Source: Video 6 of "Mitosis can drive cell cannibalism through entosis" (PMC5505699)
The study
The authors work with human epithelial cells in culture and study entosis, in which one live cell can come to lie inside another (a cell-in-cell structure). They alter small GTPases, among them Cdc42, RhoA and Rap1, and follow cell shape and behaviour by live imaging.

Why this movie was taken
It follows 16HBE human bronchial epithelial cells, attached to the dish, that stably express dominant-negative Rap1 (HA-tagged) to inhibit Rap1, a small GTPase already known to affect cell spreading. It is a single panel of widefield DIC (transmitted light); there is no fluorescent marker. Two cells are numbered in the first frame: 1 (white) and 2 (yellow). The printed clock is hours:minutes and runs from 00:00 to 09:28; the methods give one image every 8 min, with a 20x objective, at 37°C and 5% CO2. No scale bar is visible in the frames supplied.

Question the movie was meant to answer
In a monolayer with Rap1 inhibited, what do cells 1 and 2 do over about nine and a half hours, and how does their relation to each other change, if at all?

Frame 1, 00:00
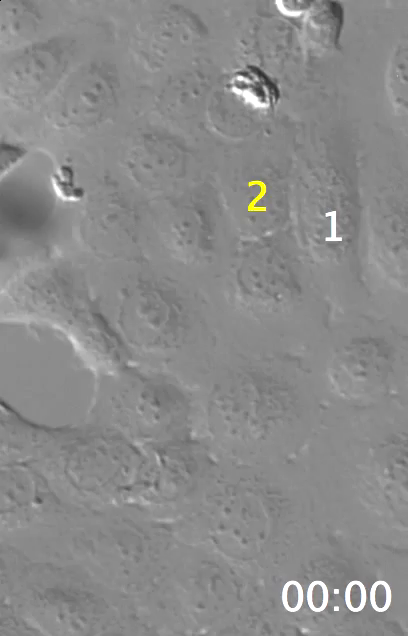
These 16HBE bronchial epithelial cells form an adherent sheet, held to the dish by integrin adhesions and normally to one another by E-cadherin junctions coupled to actomyosin. In other work, active Rap1 strengthens both kinds of adhesion and promotes spreading, so dominant-negative Rap1 should weaken the cells' grip on the substrate, most consequentially when they reshape, as in mitosis. Entosis classically follows matrix detachment: a cell still joined to its neighbour by cadherins uses RhoA-driven contractility to push inside it. The experiment asks whether inhibiting Rap1 lets attached cells take up a similar relationship.

At the start, most cells are still well spread despite the inhibitor. They are so thin that DIC shows little relief at their borders, while their large oval nuclei with dark nucleoli stand out, as expected in interphase. Cells 1 and 2 lie side by side, both low and flat, with no condensed chromosomes and no vacuole-like boundary enclosing either one; cell 1 looks somewhat elongated. The sheet is not fully closed: smooth, curved cell margins border open gaps on one side, probably under tension. A few refractile bodies on the sheet are probably dead or loosely attached cells. Adhesion is therefore sufficient for spreading at this stage, and cells 1 and 2 are simply neighbours.

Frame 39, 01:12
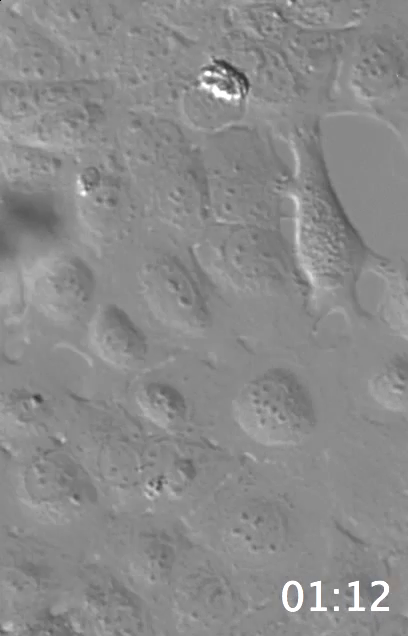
Cell 1 is losing spread area and gathering into a taller body while cell 2 stays flat, so the two neighbours now differ mechanically. A gap opens on the side of cell 1 away from cell 2 by about 00:16. Cell 1 then thickens into a granular spindle by 00:48, and by 01:12 it is stretched along the gap with a smooth, concave free edge and a steep border facing cell 2. That curved edge suggests actomyosin tension between remaining anchor points. Weakened integrin adhesion under Rap1 inhibition could let this tension win, though ordinary retraction at a free edge would look similar. Cell 1 has not rounded up or shown condensed chromosomes, so mitosis is not evident.

Meanwhile the gaps on the opposite side of the field close within about 50 minutes, so cells can still spread and migrate. Several other cells also stand taller, although focus may contribute. Neither numbered cell encloses the other.

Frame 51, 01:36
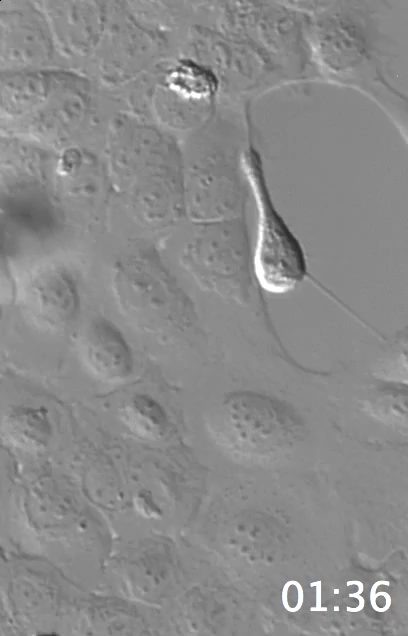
Cell 1 is now coming off the dish: its contractile cortex is pulling in the cell body faster than its remaining adhesions can hold it. At 01:20 it still has a broad foot, stretched into strands around small rounded openings. By 01:28 most of those strands have let go and the openings have merged with the main gap. By 01:36 the freed end has rounded into a thick bulb, leaving a tapered upper end and a thin, straight tether to a cell across the gap. The tether is probably a retraction fibre, taut because one contact still holds.

Losing anchors one after another fits weakened integrin and junctional adhesion under Rap1 inhibition, with myosin probably supplying the pull, but there is no control here for comparison. Early mitotic rounding remains possible, since the nucleus is unreadable; there is no obvious blebbing to suggest apoptosis. The neighbours stay flat, their smooth margin exposed beside cell 1. Cell 1 lies along that margin, with no sign that it has been enclosed.

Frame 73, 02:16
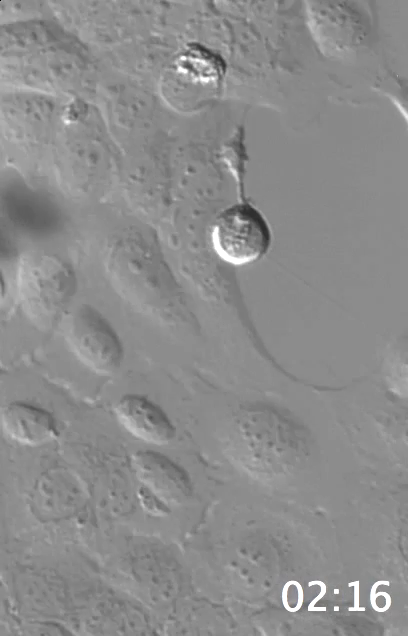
Cell 1 now looks mitotic: its cortex rounds the body into a sphere by about 02:00, and a coarse bar inside it, oblique at 01:52 and closer to upright at 02:08, is probably the metaphase plate turning with its spindle. That makes mitotic rounding the better explanation for the earlier retraction. In other cells, mitotic entry disassembles many focal adhesions while RhoA and myosin stiffen the cortex; weak Rap1-dependent adhesion would leave few anchors to resist this. By 02:16 the bar is less distinct, and no chromosome separation is visible.

The neck thins to a thread as cytoplasm apparently drains into the sphere. It is unlikely to be a cleavage furrow, because it joins a small lobe left by the tapered end and formed before any segregation. That lobe turns ragged by 02:16, perhaps still gripping a surface, while the tether across the gap fades. The sphere now abuts or slightly overlaps its flat neighbours' margin, without visible enclosure.

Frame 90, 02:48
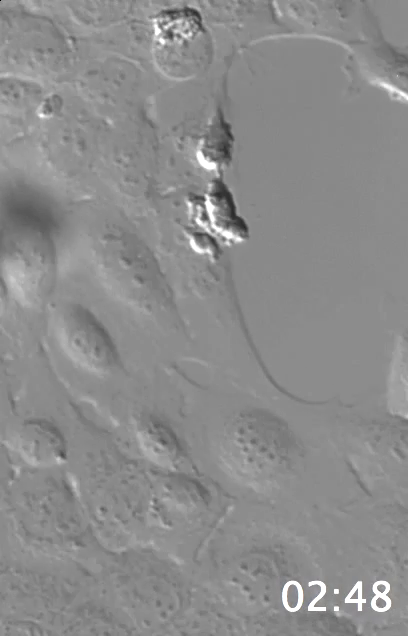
Cell 1 is probably dividing: its contractile ring appears to split the rounded body into two daughters. At 02:24 a band lies across the sphere, so if the near-upright bar at 02:08 was the metaphase plate, the spindle has since turned toward the axis of the neck. By 02:32 the residual lobe has merged into a teardrop-shaped body, and by 02:40 two similar-sized bodies are joined by a narrow bridge. In other cells, retraction fibres help orient the spindle, which may explain this axis, though chromosome separation is not resolved.

Both daughters become knobbly as the cell pinches, and by 02:48 the lower one carries large protrusions. These are probably blebs, where cytoplasmic pressure pushes membrane off the contracting cortex; poor adhesion could exaggerate them. Apoptotic fragmentation is the main alternative, and respreading or shrinkage would distinguish them. The upper daughter now lies over the edge of cell 2, whose nucleoli and straight borders stay visible beside it, and the lower one lies over the next flat neighbour. Neither is visibly enclosed.

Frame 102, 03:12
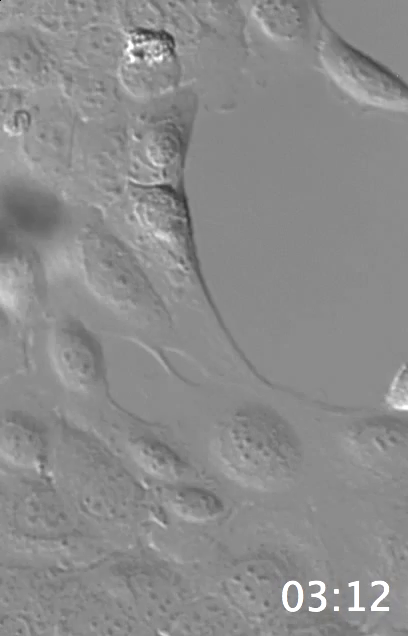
Cell 1's daughters have survived division, and the upper one appears to be settling into cell 2 instead of respreading. At 02:56 it still sits knobbly on cell 2, whose nucleoli show beside it. By 03:12 it is a small, smooth-rimmed round body within cell 2's outline, with those nucleoli outside its rim, and cell 2's smooth, concave free edge runs past it. In entosis, cadherins hold a rounded cell to its neighbour while RhoA-myosin force moves it inside, and mitotic loss of attachment can start this in adherent cells (PMC7563411). Here division supplies the loose, round partner, and weak Rap1-dependent adhesion may keep it from regripping the dish. DIC gives no depth, so a cell lying on top is still possible.

The lower daughter takes back its large blebs by 02:56, sends a process along the gap margin and lowers by 03:04, which makes apoptosis very unlikely. The sharp line between the daughters ends at cell 2's lower corner, so it is probably cell 2's border rather than a junction between sisters; abscission cannot be judged. Farther into the sheet a rounded opening appears by 03:04, so contacts there still give way locally.

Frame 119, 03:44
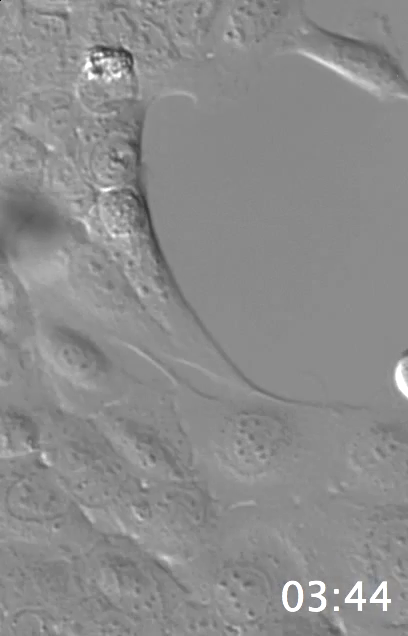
Cell 2 probably encloses the upper daughter now, giving a cell-in-cell pair in attached cells within about an hour of division. By 03:20 a complete rim surrounds the daughter, and at 03:28 it is an oval wider than the flat nuclei nearby, as expected for a whole compact daughter rather than a nucleus. Cell 2's cytoplasm with its nucleoli forms a band around the oval, bounded by cell 2's own outer margin. An entotic host typically has its nucleus pushed to the periphery beside a rounded inner cell (PMC5624876). The refractile mass inside the oval may be the daughter's re-forming nucleus. An overlying daughter is less likely but not excluded.

Cell 2 itself stays attached: its free edge raises a curved lip at 03:28, probably a transient ruffle, while its margin along the gap remains taut and retreats with the neighbouring sheet. The lower daughter is a compact, granular body by 03:44. The long band along the gap below it contains separate nucleoli and is probably the next neighbour, which this daughter overlaps. The deeper opening is largely covered by 03:20, showing that nearby cells can still spread.

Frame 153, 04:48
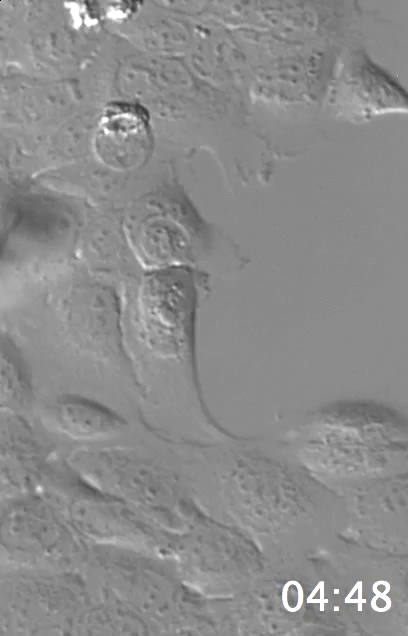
The cell-in-cell arrangement is stable, and the host's nucleus is now distinguishable: at 04:00 and 04:08 a rounded nucleus with paired nucleoli lies against the outside of the inner daughter's rim, within the same outer margin. By 04:32 to 04:48 these nucleoli sit in a narrow zone squeezed between the rim and cell 2's edge, which fits a host nucleus displaced by an inner cell. The daughter stays round; the refractile streak inside it breaks up into granular contents by 04:32, consistent with a return to interphase. Cell 2 meanwhile shifts from a taut free edge to a thin lamella over the gap by 04:48, probably driven by Rac and Arp2/3, so a host can spread while holding another cell.

The lower daughter is also compact, with a round rim at 04:16 to 04:32 and the next neighbour's nucleoli just below it, so partial overlap or enclosure there is possible. The line between the two compact bodies lengthens and straightens, as a junction under balanced tension would.

At the gap's far edge a rounded, refractile cell looks two-lobed at 04:00, anchors by 04:16 and flattens by 04:32; it may be leaving mitosis. Rap1 inhibition therefore still permits fast spreading.

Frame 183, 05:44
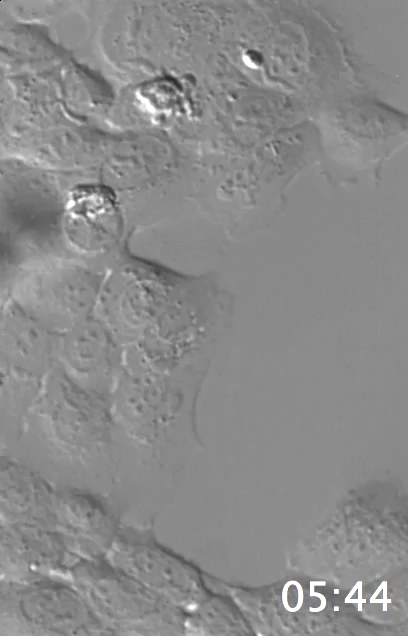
The sisters now take opposite courses: the upper daughter stays compact inside cell 2, while the lower one respreads. From 05:04 to 05:20 the inner cell's round rim encloses a smaller, granular, nucleus-like body, and cell 2's nucleus forms a dome with clear nucleoli pressed against the outside of that rim. Three nested boundaries, of host, inner cell and inner nucleus, are hard to explain with one thick cell.

The lower daughter keeps a round rim until about 05:12, then loses it and thins into broad, granular cytoplasm at the gap by 05:28 to 05:44, about three hours after division. Growing integrin adhesions and Rac-driven actin assembly probably outweigh cortical contraction there. It spreads beside the next neighbour, whose nucleus with several nucleoli stays separate, so any earlier overlap between them was reversible.

Cell 2 is itself under tension, since its free edge becomes a dark, straight to concave line by 05:28 to 05:44. The gap enlarges as the opposite margin recedes, and a cell there pulls up into a peak by 05:28. The capped, rounded body, probably a dying cell or an older inclusion, comes close to cell 2's margin without joining the pair.

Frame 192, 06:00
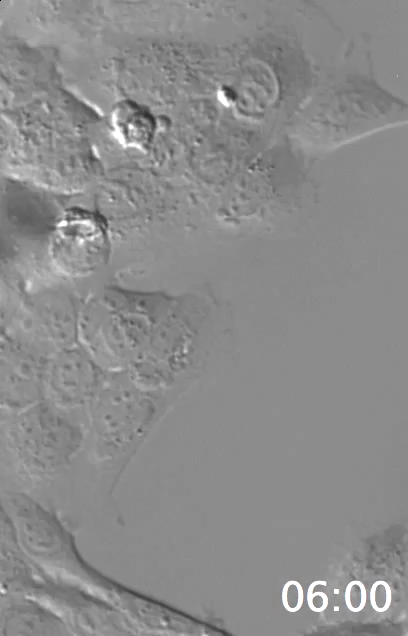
Contractile tension rises around the gap while cell 2 keeps its inner cell. The rounded, crescent-edged bulge is cell 2's margin on the side of its flat neighbours, and nested contours lie inside it at 06:00. The inner rim is hard to see at 05:52, when focus also differs, but arcs in the same place at 05:44 and 06:00 make loss or escape of the inner cell unlikely. Beside it, the lower daughter appears as a second nucleus with a cluster of bright granules, flat and attached.

The neighbour below the lower daughter pulls in its broad lamella by 05:52, and by 06:00 a thin tail trails along its edge, probably a retraction fibre still gripping the dish. The opposite margin recedes and tightens into a long, smooth concave edge. Cells retracting within 16 minutes on both sides of the gap suggest actomyosin pulling between few anchors, consistent with weak Rap1-dependent adhesion though not proof of it.

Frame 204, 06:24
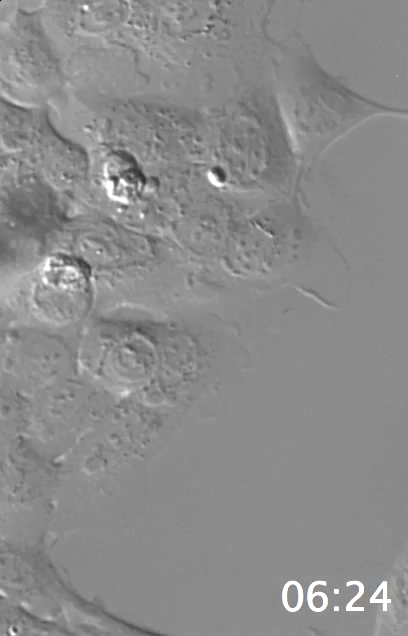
Cell 2 is contracting around the cell it already holds. Its margin toward the flat neighbours thickens by 06:08, and by 06:16 the cell tapers to a point while the nested rings inside become sharper. By 06:24 a nearly complete round contour surrounds a smaller, granular body. The outer contour could be the entotic vacuole and the inner one the daughter, or the outer one the daughter and the inner one its nucleus; DIC cannot separate these. In either case the sharper rings follow the host's thickening and do not mark a new entry, because a round body has been visible here since before 03:28.

The second nucleus just outside belongs to the lower daughter, which can be followed by its bright granules; it is a separate, spread cell and not the displaced host nucleus. Nearby cells spread again meanwhile: the retraction tail on the neighbour below disappears, and the sheet above advances toward cell 2. Host and sister are therefore both attached while the inner cell stays rounded, unlike classical entosis in suspension.

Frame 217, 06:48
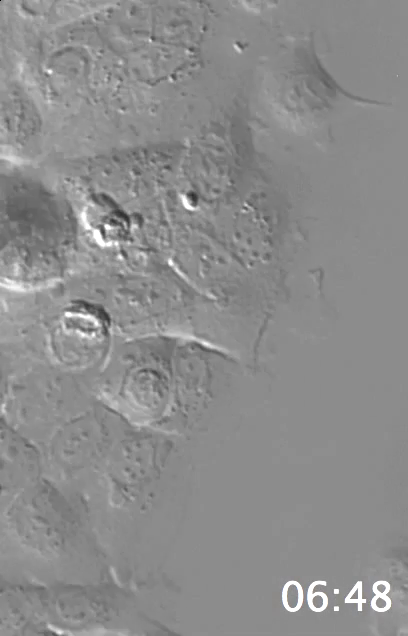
The inner cell stays rounded inside cell 2 while the host's borders tighten. Through 06:32 and 06:40 the round contour persists around a granular inner body, and by 06:48 cell 2 is an angular teardrop with a fairly straight boundary separating it from the lower daughter's nucleus. Nucleolus-like marks lie just outside the contour, toward the upper sheet, where a displaced host nucleus would fit. The contour is somewhat wider than nearby flat nuclei, and its separate inner body favours a whole cell over a nucleus, although vacuole border and nuclear envelope cannot be told apart directly here.

Tension is probably rising at cell junctions: the edge facing the advancing upper sheet becomes a steep ridge by 06:32. Farther into the sheet, another cell rises into a large dome, perhaps through mitotic rounding, though no chromosomes are resolved. Yet low lamellae largely erase the taut concave margin below the lower daughter, so contraction and spreading still coexist under Rap1 inhibition.

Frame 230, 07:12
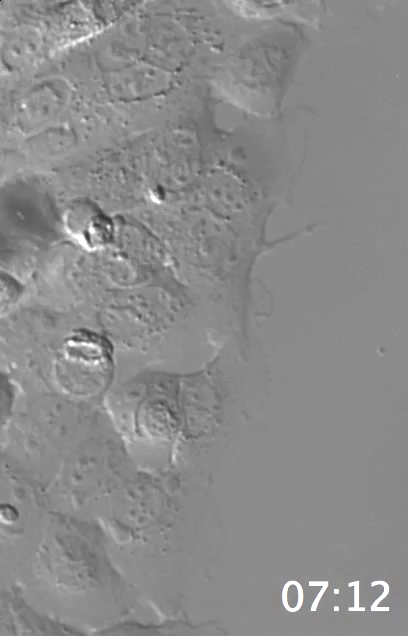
Cell 2 keeps its inner cell while its outer contacts are remodelled. Its steep junction with the upper sheet gives way: the ridge breaks up by 06:56, and by 07:04 a smooth oval opening separates the cells there. By 07:12 the opening has gone, probably covered by a thin lamella, while cell 2 keeps a taut, concave edge. Junctional tension probably exceeded local adhesion, which Rap1 inhibition could weaken, yet protrusion resealed the gap within about 8 minutes.

Nested arcs surround the granular inner body at 07:04 and still do at 07:12, when a clear, fairly straight junction separates cell 2 from the lower daughter. That junction is the host's outer border, so it does not argue against enclosure: the round contour lies wholly on cell 2's side of it. The inner cell is thus mechanically sheltered from a junction that opens and closes beside it.

Deeper in the sheet, the large dome resolves by 06:56 into a rounded, granular body beside a raised neighbouring region. Division is possible, but overlapping cells would look similar, and the body is leaving view.

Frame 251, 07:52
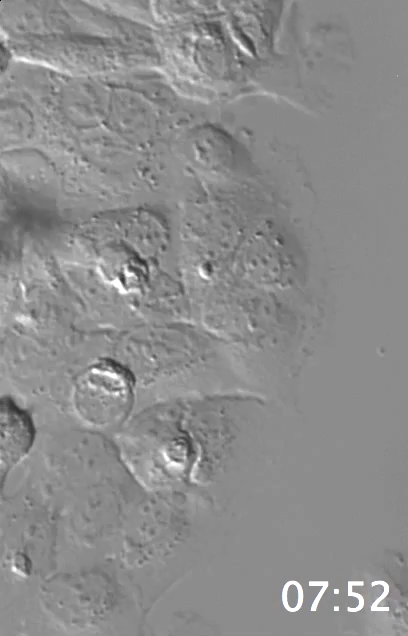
The inner cell begins to compact inside cell 2. From 07:20 to 07:36 it is a granular, round body within concentric contours, with nucleolus-like marks of the host just outside. By 07:44 its outline shrinks and steepens, and by 07:52 it is a small, strongly refractile knob, its dense part roughly one-sixth narrower than at 07:36 and its relief about twice as strong. Stronger RhoA-myosin contraction of the inner cortex would do this, but so would water loss or the first steps of entotic death; in other adherent cells, an inner cell first fills its vacuole and then shrinks (PMC5624876). Focus may exaggerate the relief.

The host responds at its border: its junction with the granular lower daughter sharpens by 07:44 and buckles around the knob by 07:52. The body presses on this junction without crossing it. Cell 2 keeps an angular, attached outline.

Above the pair, the sheet extends a broad lamella, while an edge cell contracts into a crescent by 07:28 and a dome by 07:44. The capped, rounded body stays outside the pair.

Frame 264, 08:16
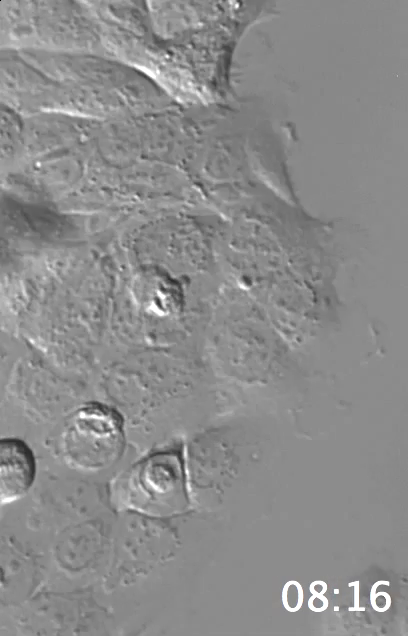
The host contracts around its compacted inner cell while flat neighbours stay spread. The buckled boundary smooths into a curve bulging toward the granular lower daughter at 08:00 and 08:08, then snaps nearly straight by 08:16. Cell 2's footprint shrinks to a small, steep-walled wedge, probably because RhoA-myosin tension exceeds weak, Rap1-limited adhesion. The earlier knob was therefore not progressing into the lower daughter; it stays inside cell 2.

The inner body completes most of its shrinkage: by 08:00 its dense part is about three-quarters as wide as at 07:36, and it stays that size through 08:16. Nested round contours are clear by 08:08, with a gap beginning to separate core from rim, as expected if an inner cell shrinks faster than its vacuole. A healthy nucleus would not normally shrink this fast, although a condensing nucleus in a dying cell could. Host nucleus and inner cell are not separable within the wedge at this contrast.

Nearby, the upper sheet spreads down toward the wedge. Beyond the capped body, another cell loses its tapered foot, rounds up and shows a bar by 08:08, probably a metaphase plate, so cells still enter mitosis.

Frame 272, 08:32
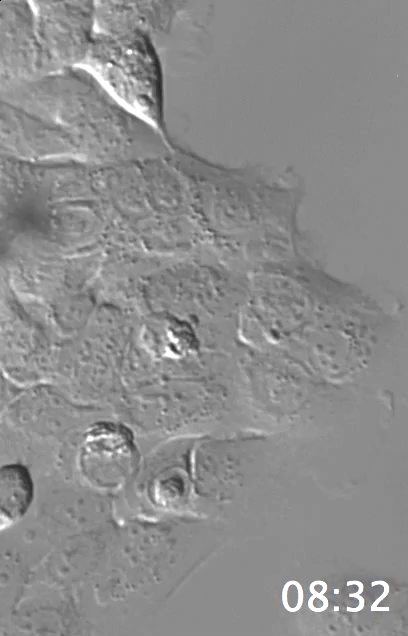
Cell 2 relaxes outward while the cell inside it stays tightly contracted, so host and inner cell behave as two mechanical compartments. By 08:24 the wedge's straight walls have softened. By 08:32 its side toward the capped body has flattened into a thin, curved margin, yet the round body keeps a sharp, smooth rim around a dense core. A nucleus would be expected to flatten and lose relief as its cell spreads, whereas this core shows relief far stronger than nearby flat nuclei. A contracted, living inner cell or a shrinking, dying one would both stay round. The host nucleus is not visible in these frames. The granular lower daughter still lies outside, across a shortened, bowed junction.

The sheet above has moved down to meet the pair along a raised edge, so crowding may add compression. Higher up, an edge cell tapers to a taut tether on the scalloped margin, again showing strong pull on few anchors. The rounded mitotic cell's bar is no longer distinct by 08:32, but division is not visible.

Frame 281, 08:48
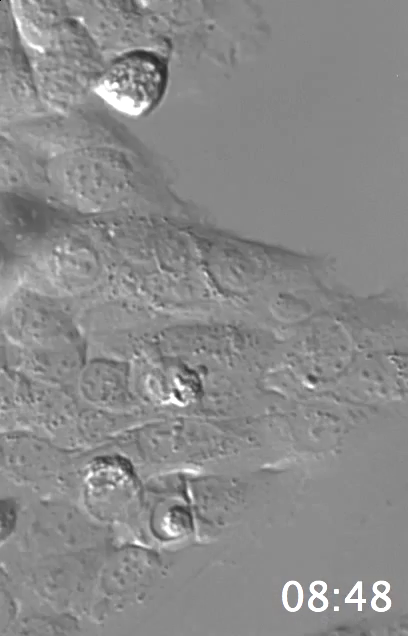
A clear space opens around the shrunken inner cell, so the vacuole that cell 2 holds it in becomes visible. At 08:40 the dense core is ringed by clear space and a sharp outer rim. By 08:48 the space remains as a crescent on the side toward the capped body, while the core presses against the re-sharpened, straight junction with the granular lower daughter. In known entosis, a contracted inner cell lies in a spacious host vacuole like this (PMC7563411). Because the core had already narrowed, inner-cell shrinkage probably opened the space, perhaps with fluid entering the vacuole. Whether the inner cell is alive cannot be judged, and the lower daughter stays outside.

The sheet above shifts toward the pair as a group, probably compressing it. The tethered edge cell left behind loses its foot and rounds up by 08:48, again showing tension beating few anchors, while the scalloped margin beneath it straightens and spreads ragged lamellae.

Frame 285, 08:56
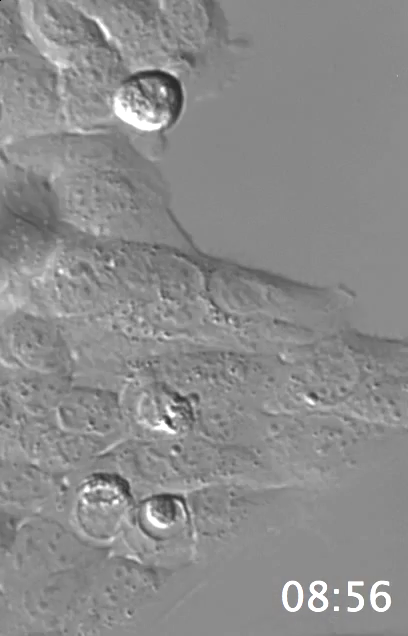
The inner cell stays tightly contracted in its vacuole while cell 2 spreads again, so the pair keeps two separate mechanical compartments. By 08:56 cell 2 lies lower and extends thin cytoplasm toward the gap, yet the vacuole's rim is nearly circular. Its shading is opposite to that of the core, as expected for watery fluid lying within denser cytoplasm. The dense core has shifted off the junction with the lower daughter toward the side facing the upper sheet, and a clear crescent now lies on the opposite side. A core that changes position inside a persistent rim fits a shrunken cell in a loose vacuole; a condensed nucleus inside a rounded cell is a weaker alternative. The lower daughter and the capped body, now almost touching the rim, both stay outside.

Higher up, the edge cell completes its rounding into a smooth sphere with an oblique internal line, possibly a metaphase plate, so mitosis may explain its lost foot. The margin beneath it sharpens into a taut cord, probably actomyosin tension returning after the brief spread.

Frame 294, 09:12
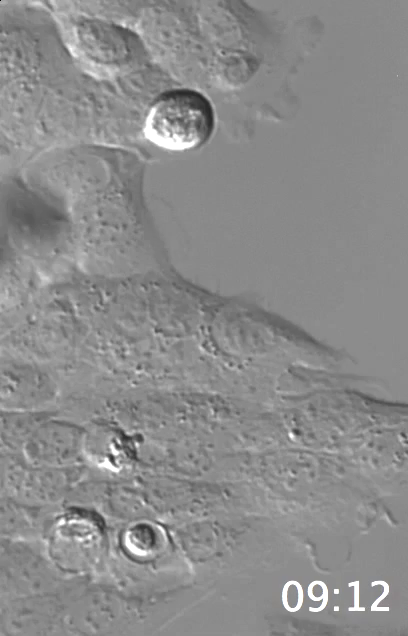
The inner cell is now loose in a fluid-filled vacuole inside cell 2. Its dense core drops to the side away from the upper sheet by 09:04, leaving a wide clear space behind it. By 09:12 it has moved back toward the middle, with a clear crescent on the side toward the capped body, while the rim stays smooth and nearly circular. An entotic vacuole around a small, contracted cell would allow this; a nucleus fixed in its own cytoplasm would be less mobile. The core has not regained the width it had before 07:44, so it may be dying, but DIC cannot show viability. Cell 2 remains flat and spread beside the granular lower daughter, so it holds the body while attached.

The edge cell stays spherical and loses its oblique line, without visible division. The flat margin beneath it tightens into a deep concave arc, whereas ragged lamellae appear in the lower gap by 09:12.

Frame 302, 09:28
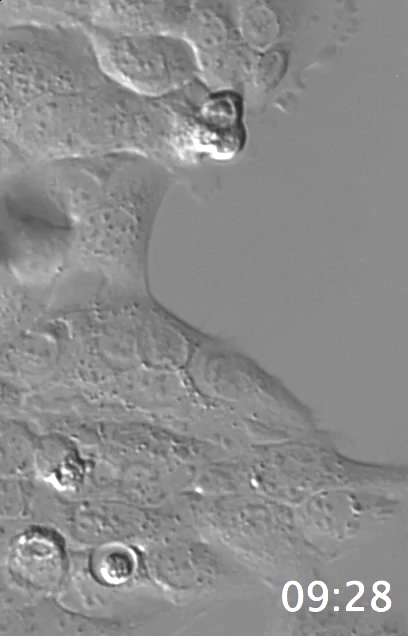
The inner cell ends the movie as a shrunken, rounded core in a vacuole inside cell 2, which is still attached and spread. The rim stays nearly circular while the granular core moves away from the upper sheet and, by 09:28, toward the lower daughter, leaving clear space behind. Nucleolus-like marks in the flat cytoplasm beside the cavity at 09:20 to 09:28 are probably the host nucleus, now free to spread. The round body can be followed back, with one blurred frame, to cell 1's upper daughter, which sank into cell 2 at about 03:12 to 03:28, so one sister is held for about six hours while the other lives as a spread neighbour. The core neither re-expands nor escapes, and its viability is unknown.

The spherical edge cell pinches into knobbly lobes by 09:20, and by 09:28 two remain beside a ragged foot on the sheet. This is probably cytokinesis with blebbing, which supports mitosis as the cause of its earlier rounding and shows that division continues under Rap1 inhibition. The flat margin below stays a taut arc, consistent with sustained actomyosin tension.

